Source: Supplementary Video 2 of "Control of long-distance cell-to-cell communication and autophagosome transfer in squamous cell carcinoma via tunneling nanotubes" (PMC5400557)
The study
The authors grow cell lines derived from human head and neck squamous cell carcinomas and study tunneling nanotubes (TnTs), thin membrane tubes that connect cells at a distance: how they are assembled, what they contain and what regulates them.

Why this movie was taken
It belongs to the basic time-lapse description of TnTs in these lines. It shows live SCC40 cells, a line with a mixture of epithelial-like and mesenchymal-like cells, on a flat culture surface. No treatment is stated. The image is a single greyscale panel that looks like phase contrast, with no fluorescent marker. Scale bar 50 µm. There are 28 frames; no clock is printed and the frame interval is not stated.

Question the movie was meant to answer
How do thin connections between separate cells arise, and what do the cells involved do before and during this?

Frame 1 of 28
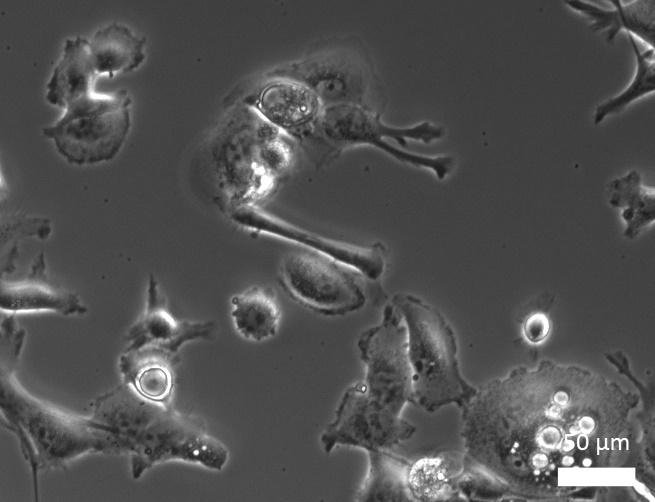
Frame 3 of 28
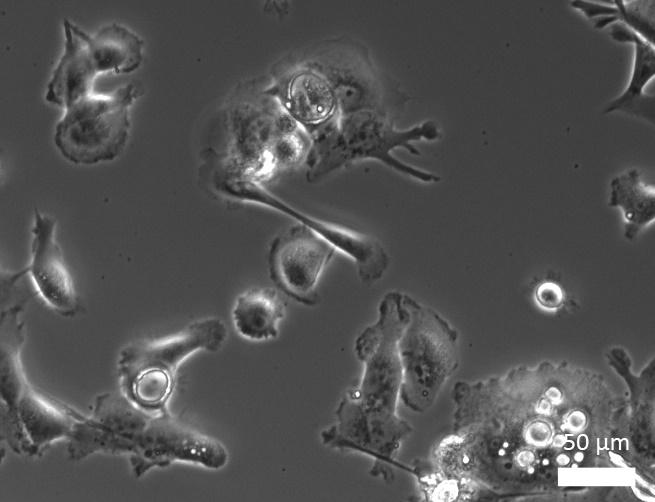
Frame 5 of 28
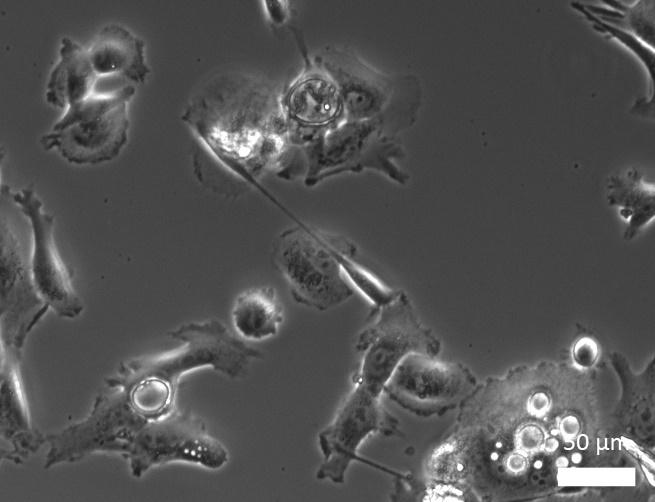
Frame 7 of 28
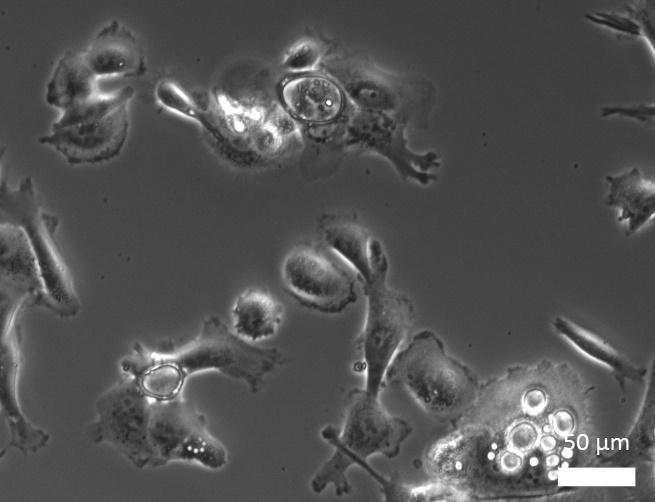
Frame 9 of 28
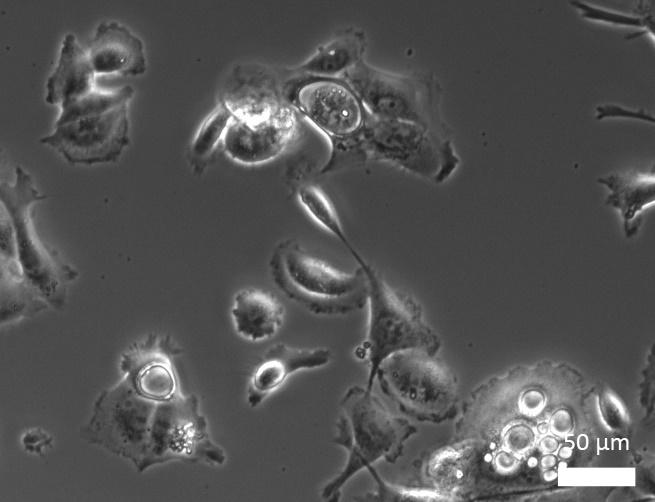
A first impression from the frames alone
A sharply bounded body keeps its identity and deforms with neighbour pulling, as an internalised cell might. The body keeps a double contour and granular contents with bright inclusions throughout. It elongates along the drawn-out neck in frames 16-20, becomes angular in frames 21-23 and rounds again in frames 24-26. The inclusions also change position within the outline. These changes suggest a deformable, mechanically coupled body with mobile contents. Cell-in-cell structures are known in squamous carcinomas; a fluid vacuole or a rounded cell on top of the cluster fits too.

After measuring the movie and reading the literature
A ringed, cell-sized body turns among cancer cells
In one film of squamous carcinoma cells, one cell-sized granular body held in a ring among its neighbours keeps its identity for about six hours, is squeezed out of round, and at one stage turns by about 115 degrees nearly as one piece; it may be a cell swallowed by another cell, but the film cannot show that it is inside.

What cannot be settled comes first: the file has one focal plane and no dye, so whether the body lies inside another cell is untested. Everything below concerns one body in one movie.

The ringed granular body can be followed in 28 of 28 frames. It is 28-38 um across, the size of a whole cell. Supplementary Figure 3 shows the same recording, labelled SCC40; matching its panels to frames 7, 10 and 14 gives about 14 min per frame.

The shape change is real: aspect ratio swings between about 1.05 and 1.44, with rounding in frames 24-26. The link to pulling is weaker than stated. The long axis follows the drawn-out neck in frames 16-18 but is 39 and 64 degrees off in 19-20, when the neck is thinnest, and the strongest elongation (frames 7-9) comes earlier, as a clear crescent opens beside the granules. Traction as the cause is untested.

The inclusions move, but in frames 9-14 they move as a block: landmarks turn 116 degrees at nearly constant spacing, and registration agrees in 5 of 5 steps. The amount depends on the chosen centre (median 114, range 42-152 degrees under jitter). Static cells do not turn, and the surrounding annulus shows no consistent turn, though that control is weak. A reverse turn in frames 20-24 is seen in one hand-paired set of inclusions, but only 2 of 4 registration steps support it and its total is unstable; it is only suggested.

A coherent soft mass fits a swallowed cell better than a vacuole with free granules. A cytoplasmic rim and tail, the clear crescent, and one other ring body carried by a cell that rounds up around it support a cell-in-cell body. Against it, no nucleus is seen, no inner membrane is proved, the outline turns with the contents, and a ringed body moving along the SCC38 monolayer also turns in 3 of 10 steps. These last two favour a rounded cell spun by its neighbours. I put cell-in-cell at about 50% and a rounded or dying cell at about 35%. SCC42B shows no such body in 25 sampled frames.

The paper's searched text, supplement, Figures 1-2 and Supplementary Figures 1 and 3 do not report the body. Entosis in adherent cells is well described, nearest in PMC5505699. What remains is one measured turn of a body of uncertain location: an ordinary, modest finding.

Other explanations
(1) Rounded or dying cell wedged between or lying on neighbours, about 35%. For: outline turns with contents; the SCC38 ringed body turns while moving along a monolayer; bright halo in frames 24-26. Against: host-like rim and tail, clear crescent, body in focus with adherent cells during strong shape change.
(2) Fluid vacuole or macropinosome with debris, about 10%. For: large clear vacuoles occur here (lower-right cell). Against: fixed spacing of inclusions through the frame 9-14 turn; neighbouring vacuoles look smooth.
(3) Whole collapsed vacuolated cell, about 5%. For: in SCC38 one vacuolated cell collapses into a ringed granular ball (frames 13-15). Against: here spread cytoplasm is attached from frame 1.
(4) Imaging artefact, under 1%: static controls show 0 +/- 4 degrees.
A third control patch, on moving cells, gave erratic angles (-28 to +42 degrees, r up to 0.76), so registration angles alone are not proof; the landmarks and constant spacing are needed.

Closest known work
Nearest opened: PMC5505699, time-lapse of entosis in adherent epithelial and cancer cells. Same: whole cell in a vacuole of an adherent host, live imaging. Differs: dyes and confocal prove internalisation and follow fate; turning did not appear in the passages returned. Also opened: PMC9280122, cell-in-cell events in oral squamous carcinoma, including cell lines; PMC7563411, entosis in cancer including head and neck; PMC8534218, outer cell stretched around an inner cell that can survive 12 h or longer; PMC5400557 (source), same movie, body not discussed. Abstract only: PMC10572403, oral carcinoma spheroids. Left as new: a measured near-rigid turn of one such body, of uncertain location. Searches on rotation or deformation of engulfed cells found no match, in open titles and abstracts only.

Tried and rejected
Scale of 197 px was wrong (label and cell pixels included) and replaced by 77 px; micrometre values printed in a check should be ignored. Elongation along the neck was rejected for frames 19-20. Independently drifting contents were rejected for frames 9-14. The reverse turn in frames 20-24 was downgraded after only 2 of 4 steps cleared the null and the jitter test was unstable. Registration in frames 14-20 and 24-28 is near or below null and was dropped. SCC38 automatic outlines snag on internal lumps, so their aspect ratios are not used. The surround annulus is a weak control because only 3 of 5 steps in frames 9-14 clear its null.

